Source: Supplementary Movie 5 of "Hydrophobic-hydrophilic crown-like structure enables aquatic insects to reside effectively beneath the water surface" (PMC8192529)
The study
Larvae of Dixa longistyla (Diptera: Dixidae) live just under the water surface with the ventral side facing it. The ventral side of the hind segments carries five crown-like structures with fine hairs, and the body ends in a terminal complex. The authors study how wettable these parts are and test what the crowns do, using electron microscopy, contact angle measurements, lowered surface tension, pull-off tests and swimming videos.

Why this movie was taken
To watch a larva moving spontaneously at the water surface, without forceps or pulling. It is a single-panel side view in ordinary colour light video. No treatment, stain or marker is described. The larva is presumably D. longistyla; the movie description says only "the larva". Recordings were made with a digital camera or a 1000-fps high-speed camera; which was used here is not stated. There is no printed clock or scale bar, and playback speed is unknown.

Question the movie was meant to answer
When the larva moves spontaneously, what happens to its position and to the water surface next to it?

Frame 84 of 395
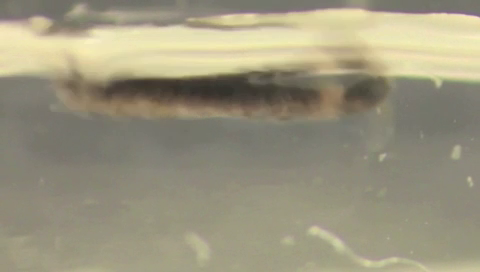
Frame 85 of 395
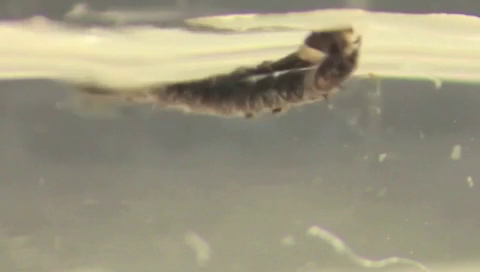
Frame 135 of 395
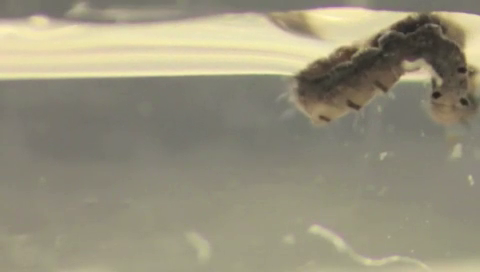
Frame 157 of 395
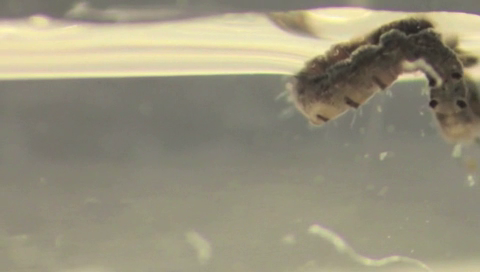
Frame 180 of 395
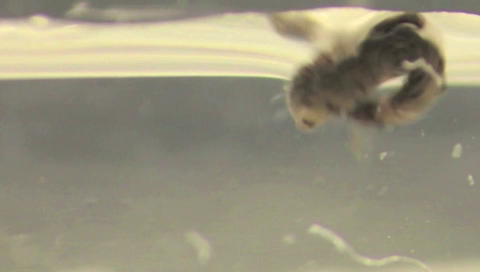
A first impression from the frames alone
The stroking larva drags the water surface down with its hind trunk, and film and body rise back together. Seen: as flexion passes into the hind trunk, it sags into a U. The bright film edge follows the inside of the U to almost a trunk width below the undisturbed waterline, with a sharp crease leading to the lowest point. The trunk is a nearly straight sloping bar again about two original frames later, and the dip has shrunk to a small residual bend. The larva neither sinks nor leaves the surface, and the stroke gives almost no net travel. Inference: the attached film is loaded by muscle and its surface tension pulls the body back up, acting as a restoring spring. Muscle, cuticle and trunk roll could share the effect. This most directly answers the movie's question, but it is one event shown three times.

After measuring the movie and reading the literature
Bending midge larva dents the water surface
When one meniscus midge larva bends hard, its attached hind body pulls a dent in the water surface above it and both come back within about two video frames, which is what the authors already say this movie shows.

What decides whether surface tension springs the larva back, namely bending in low-tension or submerged water filmed fast, cannot be tested with these files. What can be said is narrower.

Meniscus midge larvae hang belly-up from the water surface by five crowns of water-repellent hairs. The first reader reported that the hind trunk drags the film down in one deep stroke and that film and body rise together.

The dip is there, in one larva and one event. The film edge lies 8, 14, 26 and 34 pixels below the distant waterline in native frames 126-129, then 10 and 6. Thresholds 140-170 agree, a lower one fails, and empty water gives about 1 pixel. The dip is about 0.7 of a trunk thickness. The replays are copies. The rear end finishes where it began.

Two corrections matter. First, the bright band is most likely the underside of the surface acting as a mirror: the head matches its upper copy upside down in 10 of 10 frames, though the one Movie 1 frame tried did not. The closing 'sloping bar' is then probably a trunk lying flat and pointing toward the camera. A flat film should not appear below its own far edge, so the dent itself stands. Second, it is not the only depression. An earlier one shrinks from 31 to 12 pixels over about eight frames, then stays at 10-13 while the larva holds its pose. Fast, nearly full return is therefore 1 of 2.

In Movie 6 a clamped larva pulls the film down about 2.4 trunk thicknesses before it lets go, so the spontaneous dip is well inside the range where attachment holds. Some upward pull from an attached, depressed film is unavoidable. That it dominates is not shown: a held pose holds the dent, the front coil is changing in the same frame step as the recovery, and larvae in low-tension water are shown curled and later straight (Fig. 4b). Muscle setting the shape, with the film following and helping, fits better.

The paper already owns the finding. The movie description says the movements curve the water surface and the larva is 'immediately pulled upward to the original water surface by the surface tension'; the Results use it as support for crown adhesion. No figure viewed (1, 4, 5, 6) plots depth or timing; the peer review file could not be read. What is new is small: depth, timing, and a slower, held depression that slightly weakens 'immediately'. I score it as real, already reported, and of low interest.

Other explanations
(a) Muscle and cuticle set the shape and the film follows: for, depression held with held posture, coil changing with recovery, Fig. 4b; against, an attached depressed film must exert some upward force. As main driver 0.6. (b) Dip is only roll or perspective: for, oblique view and mirror images, no second view; against, a flat film seen from below should not project below its far edge, yet it lies 34-40 px below, with surface contours bending toward it. 0.05 for the dip, about 0.8 for the 'sloping bar'. (c) Flow dents the film without attachment: against, film edge hugs the trunk and one depression stays while the larva is still. 0.03. (d) Editing artefact: replays are copies of one sequence; 0.02.

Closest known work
Nearest, opened: PMC8192529, the source; same movie, event and surface-tension explanation. Left as new: only depth, timing, and the slower held depression in the same clip. PMC5316934 (passages opened): Aedes togoi siphon lobes are pulled out and spread by surface tension and hang from the surface; same upward capillary pull, but respiratory lobes, not a bending trunk. PMC11953326, PMC5150985, PMC7596521 (search listing only): surface-tension-limited jumping from above the surface.

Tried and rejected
Replays as independent strokes: they are copies. Threshold 130: fails, 140-170 agree. Mirror test: 10 of 10 main-movie frames, contrary in the single Movie 1 frame. Film-body lag: not resolvable. My earlier figure of about 1.5 trunk thicknesses for Movie 6 was too small; about 2.4 after locating the free surface. My earlier treatment of the dip as the only one was wrong. Five other movies seen as contact sheets: no second spontaneous side-view dip. Five literature searches: no independent Dixidae measurement found.

